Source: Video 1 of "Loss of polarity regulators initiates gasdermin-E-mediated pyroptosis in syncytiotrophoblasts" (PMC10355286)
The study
The authors culture small pieces of human placenta and primary trophoblasts to ask how atypical PKC (aPKC) polarity kinases and the cytokine TNF-α affect the syncytiotrophoblast, the single giant multinucleated cell that covers the maternal-facing surface of the placenta.

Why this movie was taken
It is the control for a companion movie of an explant treated with TNF-α. A 9-week-gestation human placental explant was embedded in 1% low melting point agarose, cultured overnight, then given control treatment (no TNF-α) and filmed at 37°C, 5% CO2. Single panel, oblique brightfield, greyscale, 20x/0.7 lens; there is no fluorescent marker. Z-stacks (2 µm step) were taken every 30 min for 24 h; the 49 frames fit one frame per 30 min. No clock is printed. Scale bar 50 µm. The frames carry no labels naming structures, and how the displayed plane was chosen is not stated.

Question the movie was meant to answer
What does the surface of a control explant look like over 24 h in culture, and does it change, as a baseline for comparison with the treated explant?

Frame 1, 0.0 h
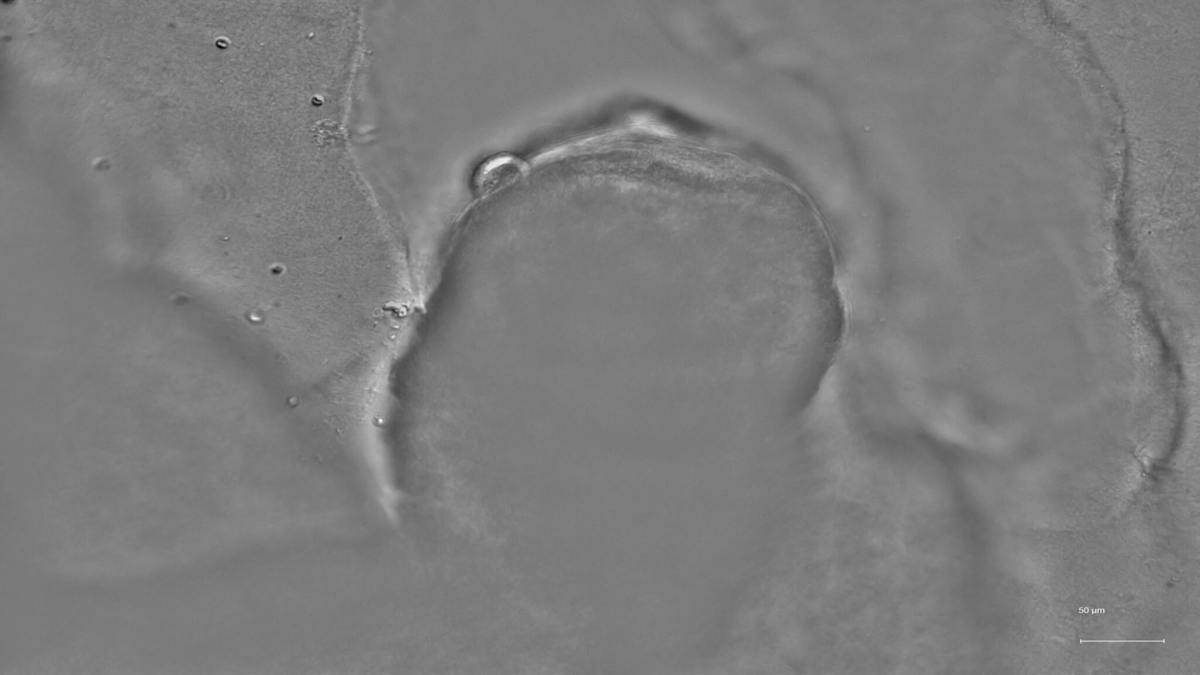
The rounded dome is most likely the tip of a chorionic villus, the placental branch that in life is bathed by maternal fluid. From other work, a first-trimester villus has a core of mesenchyme and fetal capillaries, a layer of cytotrophoblasts on a basement membrane, and over these the syncytiotrophoblast. This one continuous cell has no lateral junctions; it exchanges nutrients and gases, secretes hormones and bars pathogens through a microvillous apical membrane backed by cortical actin. It cannot divide, so fusing cytotrophoblasts must renew it. aPKC helps maintain that apical identity, and the study asks whether inflammatory TNF-α disturbs it; this untreated explant shows what culture alone does.

At the start the villus, roughly 270 µm across, keeps a smooth, continuous outline wherever its edge is in focus, which suggests an intact covering. Microvilli and the separate trophoblast layers are not resolved, and the thick core hides its vessels. One rounded body, about 30 µm wide with granular contents, sits on the shoulder of the tip. It could be a surface bleb, a small syncytial sprout or an attached dying cell; a single frame cannot decide. Small granules beside the flank are probably debris from dissection or overnight culture, held in the surrounding agarose.

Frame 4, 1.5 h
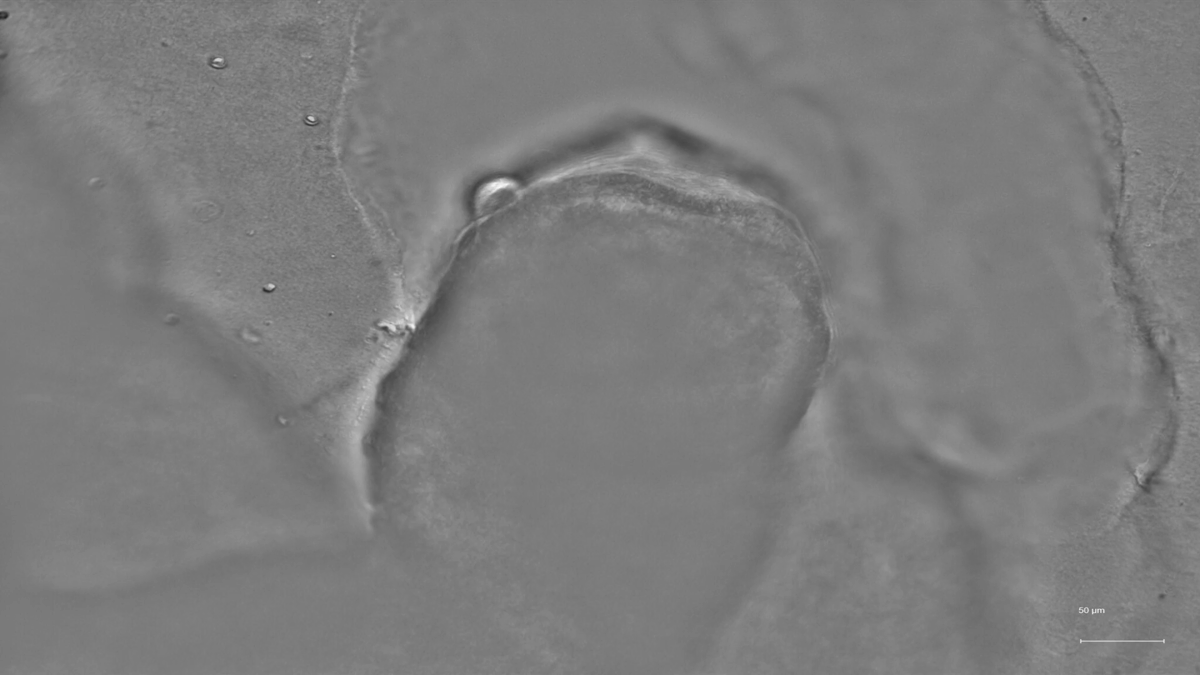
The villus covering holds steady over these 90 minutes. The tip keeps its rounded shape and an unbroken edge wherever it is in focus, with no new blebs, gaps or peeling, as expected if the syncytiotrophoblast's cortex and its attachment to the layers beneath are intact. The villus moves by roughly 10 µm, but the granules in the agarose move in much the same direction, so most of this is gel or stage drift rather than contraction of the tissue.

The rounded body stays attached at the same place on the shoulder. The thin surface line now seems to pass beneath it, which suggests it sits outside the main surface; this would suit a bleb or an adherent cell, though a sprout on a narrow neck is not excluded. It looks slightly narrower and its granular contents are less distinct, but the focal plane has also shifted, so shrinkage cannot be claimed. So far, culture alone causes no visible surface breakdown here.

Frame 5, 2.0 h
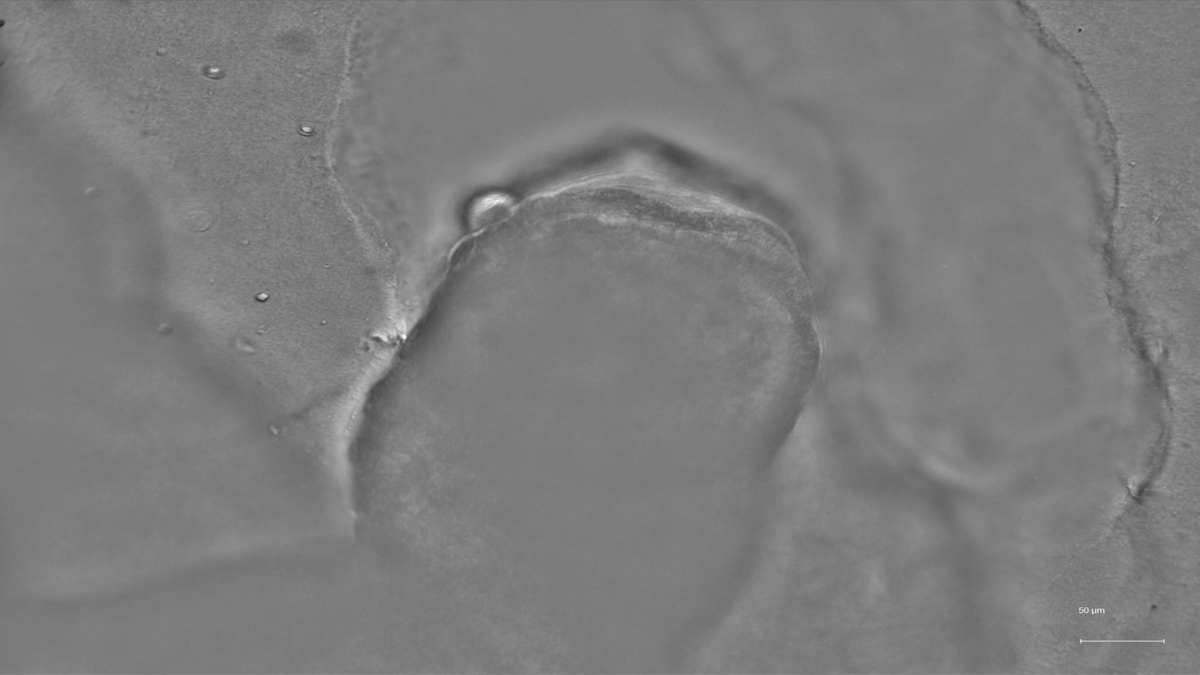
The villus covering remains continuous, but beside the rounded body the surface line now bows outward more clearly, enclosing a shallow lens roughly 25 µm long. A fainter arc was already there at 1.5 h, so this is a better-defined contour rather than a wholly new one. The syncytiotrophoblast may be lifting slightly here, either as a low bleb where its membrane parts from the cortex or as a small fluid pocket under the layer. A change of focal plane through an existing fold would look much the same, so one interval cannot establish growth.

The rounded body stays attached, with a similar size and sharper outline, which argues against the shrinkage considered earlier. The villus moves with the agarose granules, but its tip and flanks shift a few micrometres further than they do. That could be slight settling or relaxation of the tissue, or a focus effect. No rupture or shedding is visible.

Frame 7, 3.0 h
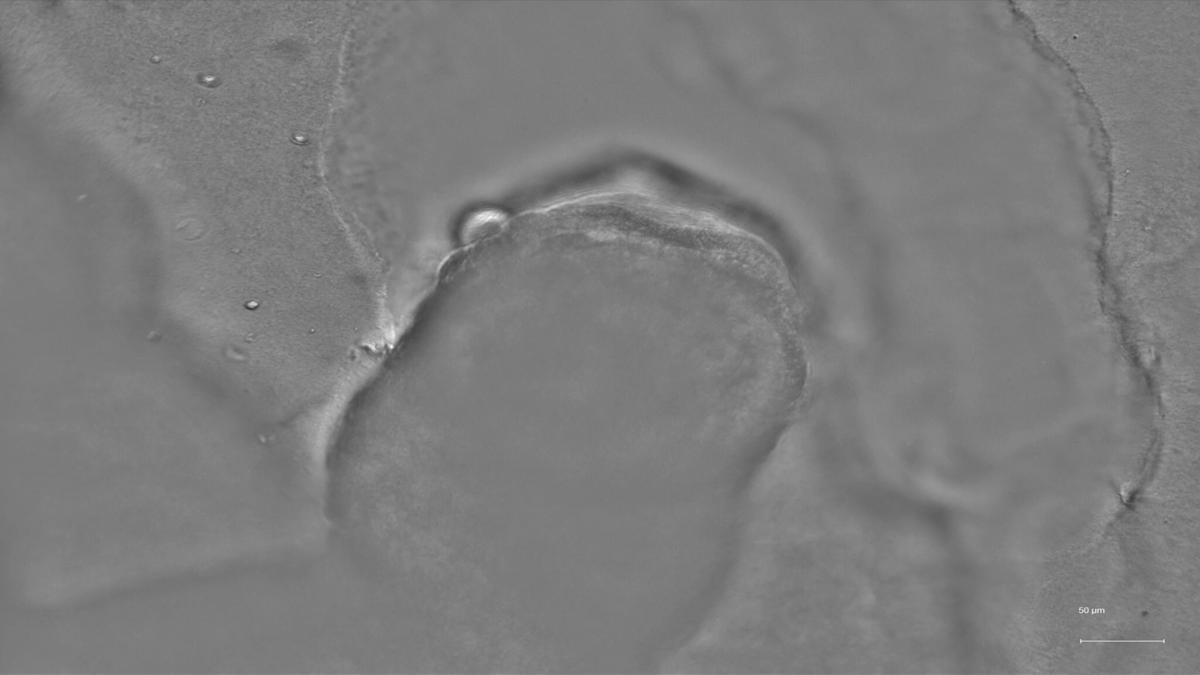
The villus is moving as a unit within its gel while its covering stays continuous. Its tip has drawn back about 5–6 µm more than the agarose granules moved, and the lower part of both flanks has shifted sideways in the same direction by roughly 10 µm more than they did. The width barely changes, so swelling or general shrinkage is a poor explanation. The villus is probably leaning or settling as the explant relaxes in soft agarose, perhaps pulled from its base outside the field; active contraction of the stroma is possible but untested here. Small debris beside the flank moves with the gel instead, so the villus surface seems to slip past it.

The low bulge persists through this hour, which suggests a real surface feature. Its outer contour is slightly more stepped, but its inner boundary has faded, so growth is not shown. The rounded body remains attached beside it, and no rupture or shedding is visible.

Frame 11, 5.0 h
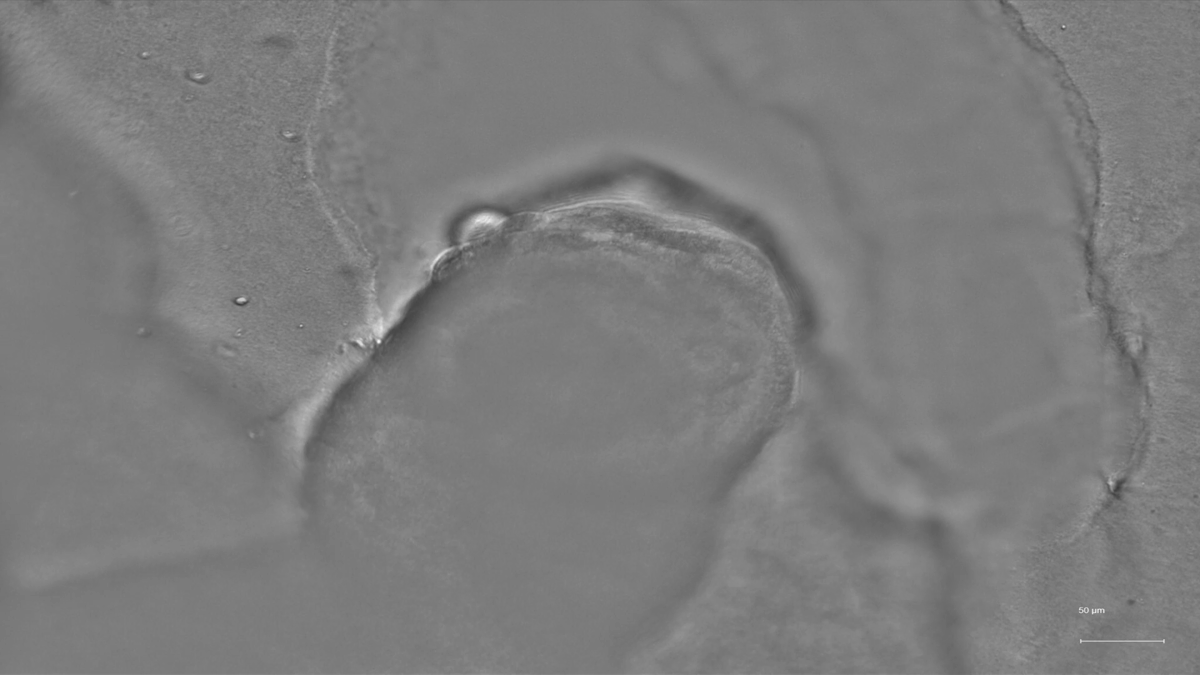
The villus keeps pivoting slowly within its gel, and its covering stays continuous wherever the edge is in focus. Its lower flanks shift sideways roughly 8–10 µm more than the agarose granules, while the tip shoulder hardly moves in the field and the width is nearly unchanged. This supports the leaning or settling proposed earlier over swelling or shrinkage, and the steady pace gives no hint of a contraction.

The syncytiotrophoblast's low bulge becomes more distinct, mostly after 4.0 h, with a sharp outer rim and a granular interior, still roughly 25 µm long. Granular contents favour cytoplasm, such as a local thickening or fold, over the clear fluid pocket I suggested before. Its length hardly changes, so the pivot may be turning it into focus rather than it growing. On the other side of the rounded body a second, very low arch of the surface begins to show.

The rounded body stays attached, its lower edge now more overlapped by the surface contour, also as expected if the shoulder is rotating. There is still no rupture or shedding.

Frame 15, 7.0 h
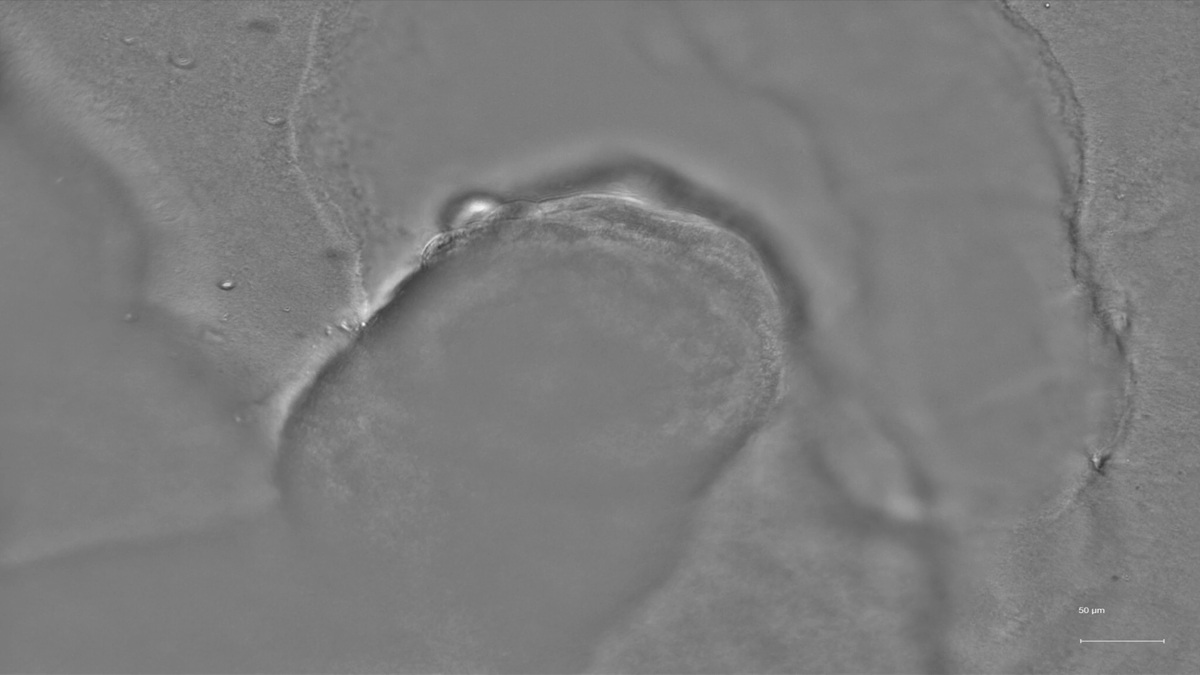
The villus continues its slow pivot, and its covering stays continuous wherever the edge is in focus. The lower flank next to the debris moves sideways about 6 µm more than the agarose granules, while the tip lags behind their drift by a similar amount. The width holds nearly constant, and the shift accumulates gradually rather than in a pulse, again favouring passive settling over contraction or swelling.

The syncytiotrophoblast's granular bulge persists at roughly the same length. By 7.0 h its rim is less prominent, so it has not grown into a larger bleb. The rounded body stays attached, but its granular interior gives way to a smooth, bright cap whose lower side is overlapped by the villus contour. That probably reflects the shoulder carrying it out of focus, since its outer extent changes little; lysis or resorption is not shown.

Fine granular texture is clearer beneath the far flank, possibly trophoblast cytoplasm coming into focus, though the layers cannot be separated. No rupture or shedding is visible after 7 h.

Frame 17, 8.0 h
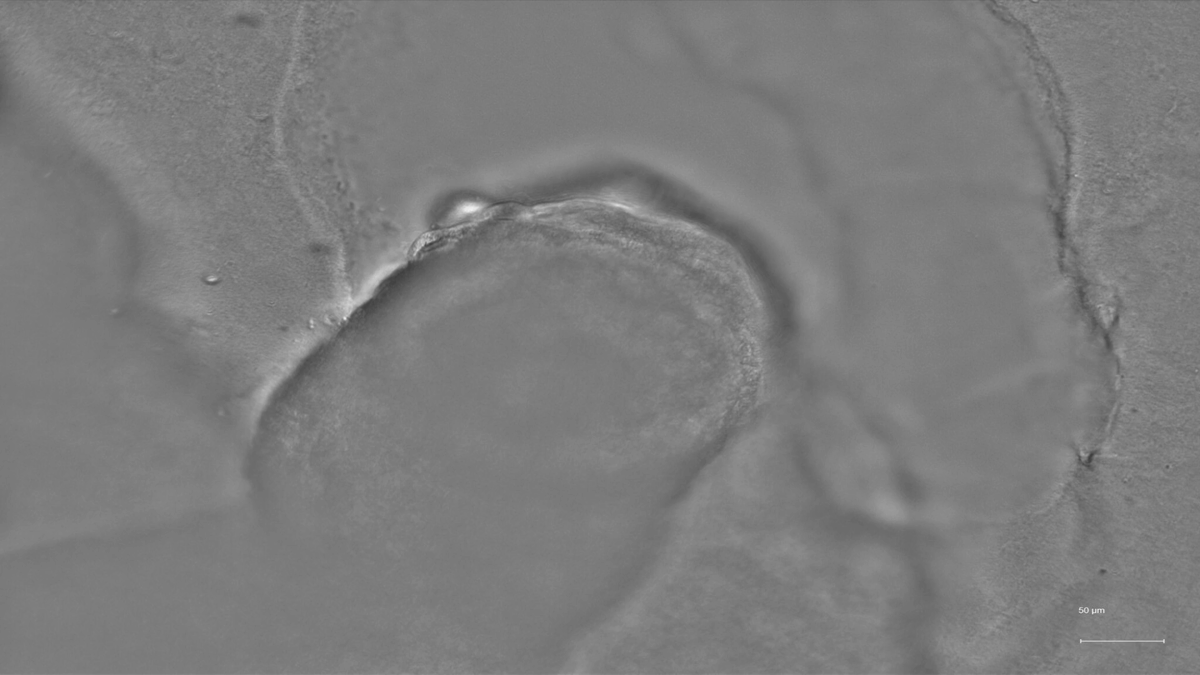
The villus keeps leaning within its gel, and its covering stays continuous at the tip and flanks wherever they are in focus. The flank nearest the debris moves sideways roughly 7–10 µm more than the agarose granules, the opposite flank only about 4 µm more, and the rounded body slightly less than the granules. This uneven but steady shift again suits a pivot. The few-micrometre gain in apparent width could come from the new viewing angle, so swelling is not shown.

The syncytiotrophoblast's granular bulge regains a sharp rim, and a dark cleft within it becomes clearer while its length stays near 30 µm. The earlier loss of prominence was therefore probably a focus effect rather than regression, and the cleft favours a fold over a simple bleb. From 7.5 h a faint, thin-walled loop, about 10–15 µm wide, is visible just outside the low arch beyond the rounded body; it could be a small bleb or an attached vesicle coming into focus.

The rounded body stays attached as a bright, slightly flatter cap, increasingly overlapped by the surface contour, probably through the same rotation rather than resorption. No rupture or shedding is visible.

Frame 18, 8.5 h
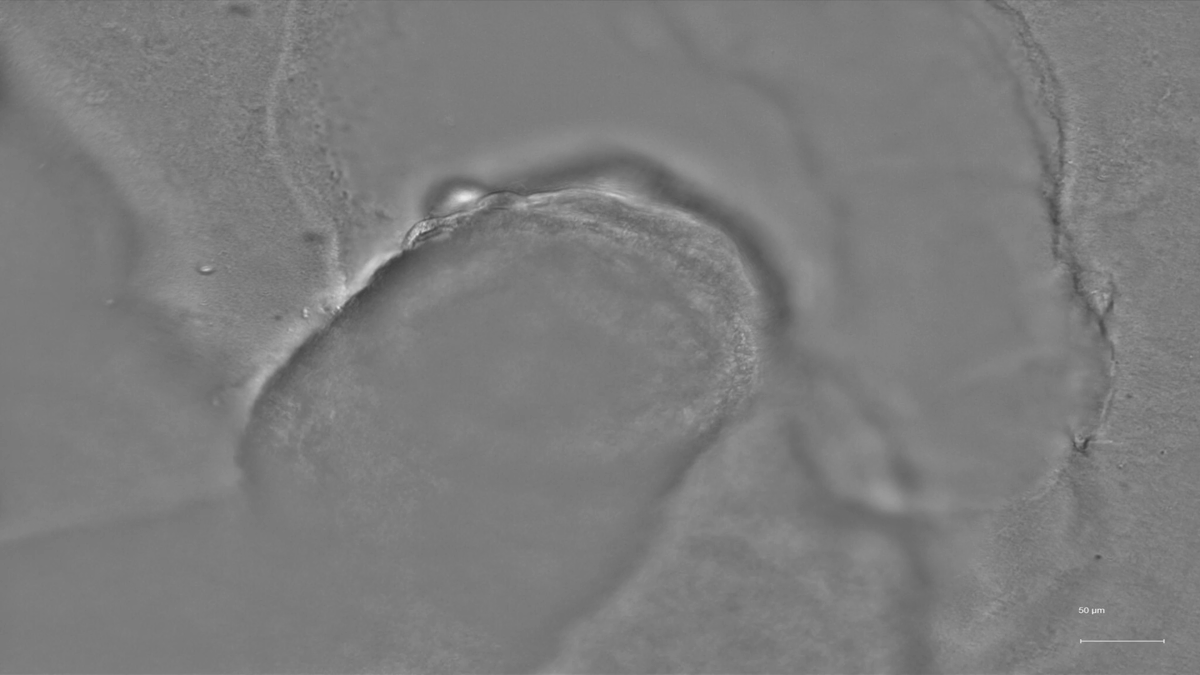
The villus covering remains intact over this half hour, and the tissue hardly moves relative to its gel. The tip, rounded body and nearer flank shift by about 7–9 µm, close to the 7–10 µm that the agarose granules travel, so this step is mostly shared drift. The lean has therefore slowed or paused for now, which fits irregular passive settling and gives no sign of contraction or swelling.

The syncytiotrophoblast's granular bulge keeps its length of roughly 30 µm, and its rim and internal cleft stay sharp. Their persistence supports a stable surface fold over a transient bleb. On the other side of the rounded body, the second low arch stands out slightly better; it has been traceable since about 5 h, so this is probably focus rather than new growth. The thin loop outside it stays faint and similar in size. The rounded body stays attached, its exposed cap little changed, and no rupture or shedding is visible.

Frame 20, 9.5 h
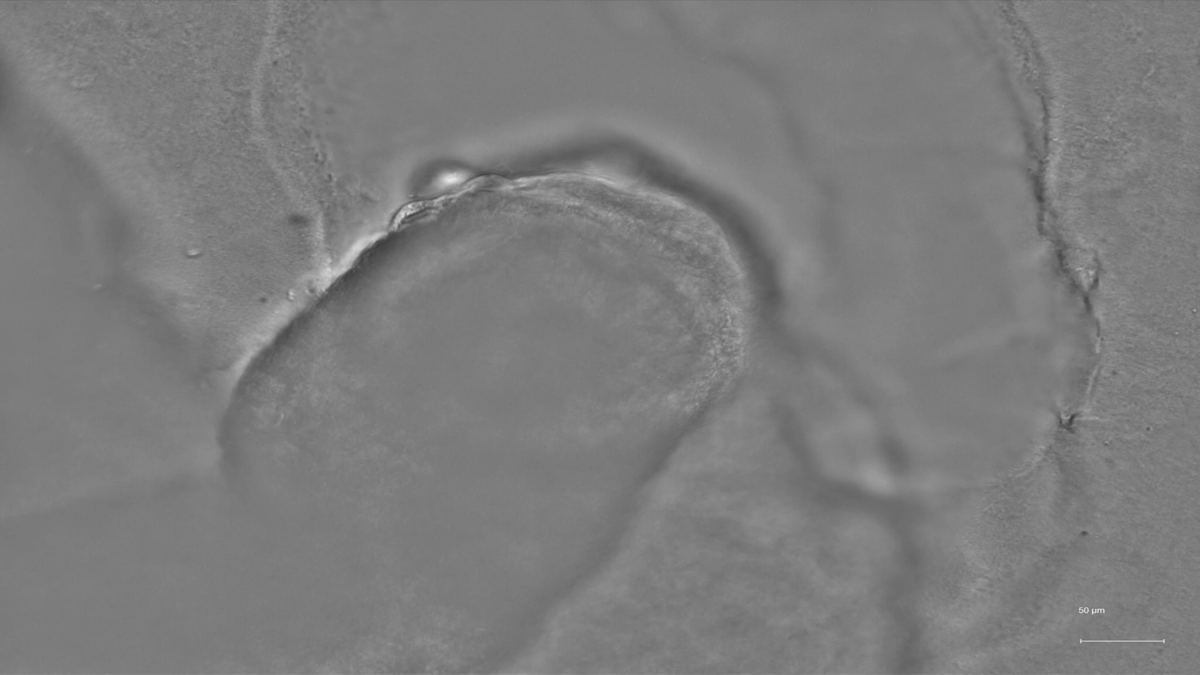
The villus resumes its slight lean within the gel, and its covering stays continuous wherever the edge is in focus. Most of the movement is shared drift: the agarose granules, the tip and the rounded body all travel by roughly 11–13 µm. The lower part of both flanks goes about 5–8 µm further sideways, in the same direction as before. The 8.5 h lull was therefore a pause rather than an end point, which again suits passive settling. With the tip's curvature unchanged, nothing suggests contraction or swelling.

The syncytiotrophoblast's granular fold keeps its length and cleft, with its rim still sharp, and the low arch beyond the rounded body also persists. A bleb driven by cortical actomyosin would, in other cells, usually swell and retract within minutes; half-hourly sampling could miss such cycles, but the same shapes returning for hours favour stable surface relief. The rounded body remains attached, and no rupture or shedding is visible, so this control surface still looks intact at 9.5 h.

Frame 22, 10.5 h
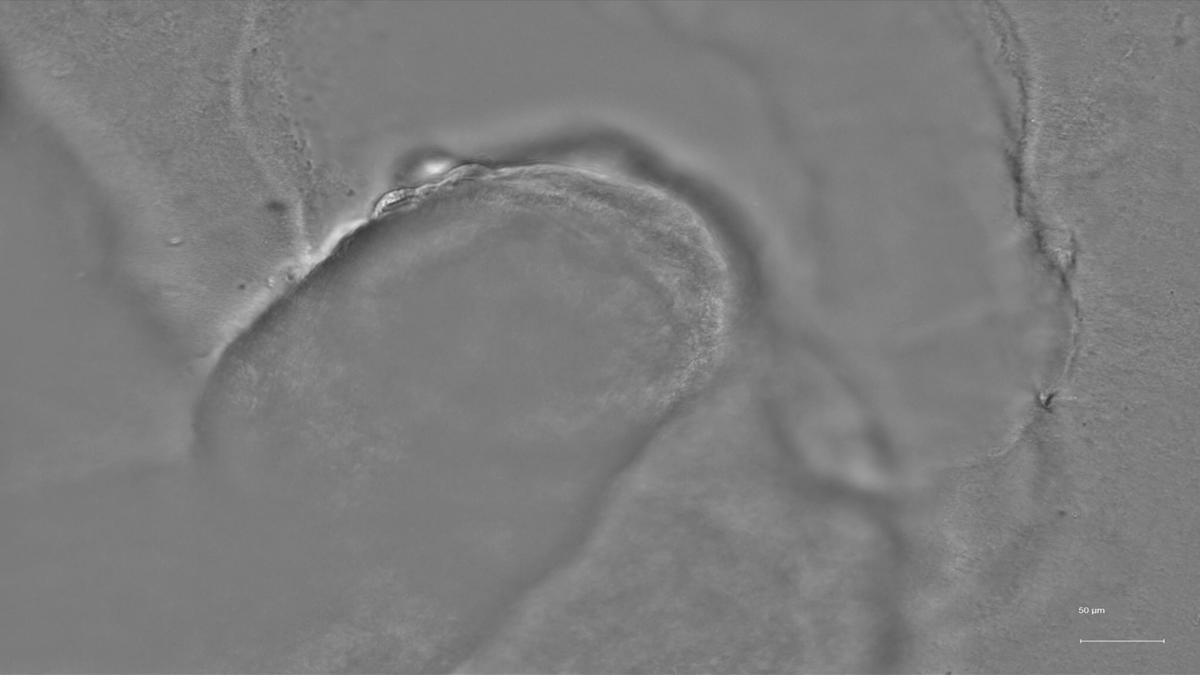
The villus covering stays intact over this hour, and most of its movement is still shared with the gel. The tip, rounded body and granular fold travel about 12–15 µm, much like the granules beside them. Particles on the far side of the explant travel about 18 µm, so the gel itself is turning or deforming. The earlier figures for tissue slipping past the agarose are therefore rougher than I implied. The lowest part of the far flank still seems to go several micrometres further, which could be continued leaning or a focus effect.

The syncytiotrophoblast's fold keeps its length and internal cleft, and its stepped outline runs on into the low arch beside the rounded body. Being carried along together without changing shape suggests both are fixed relief of the surface layer rather than active blebs, though short cycles would be missed. The rounded body remains attached with its cap little changed. I see no new bulge, rupture or shedding.

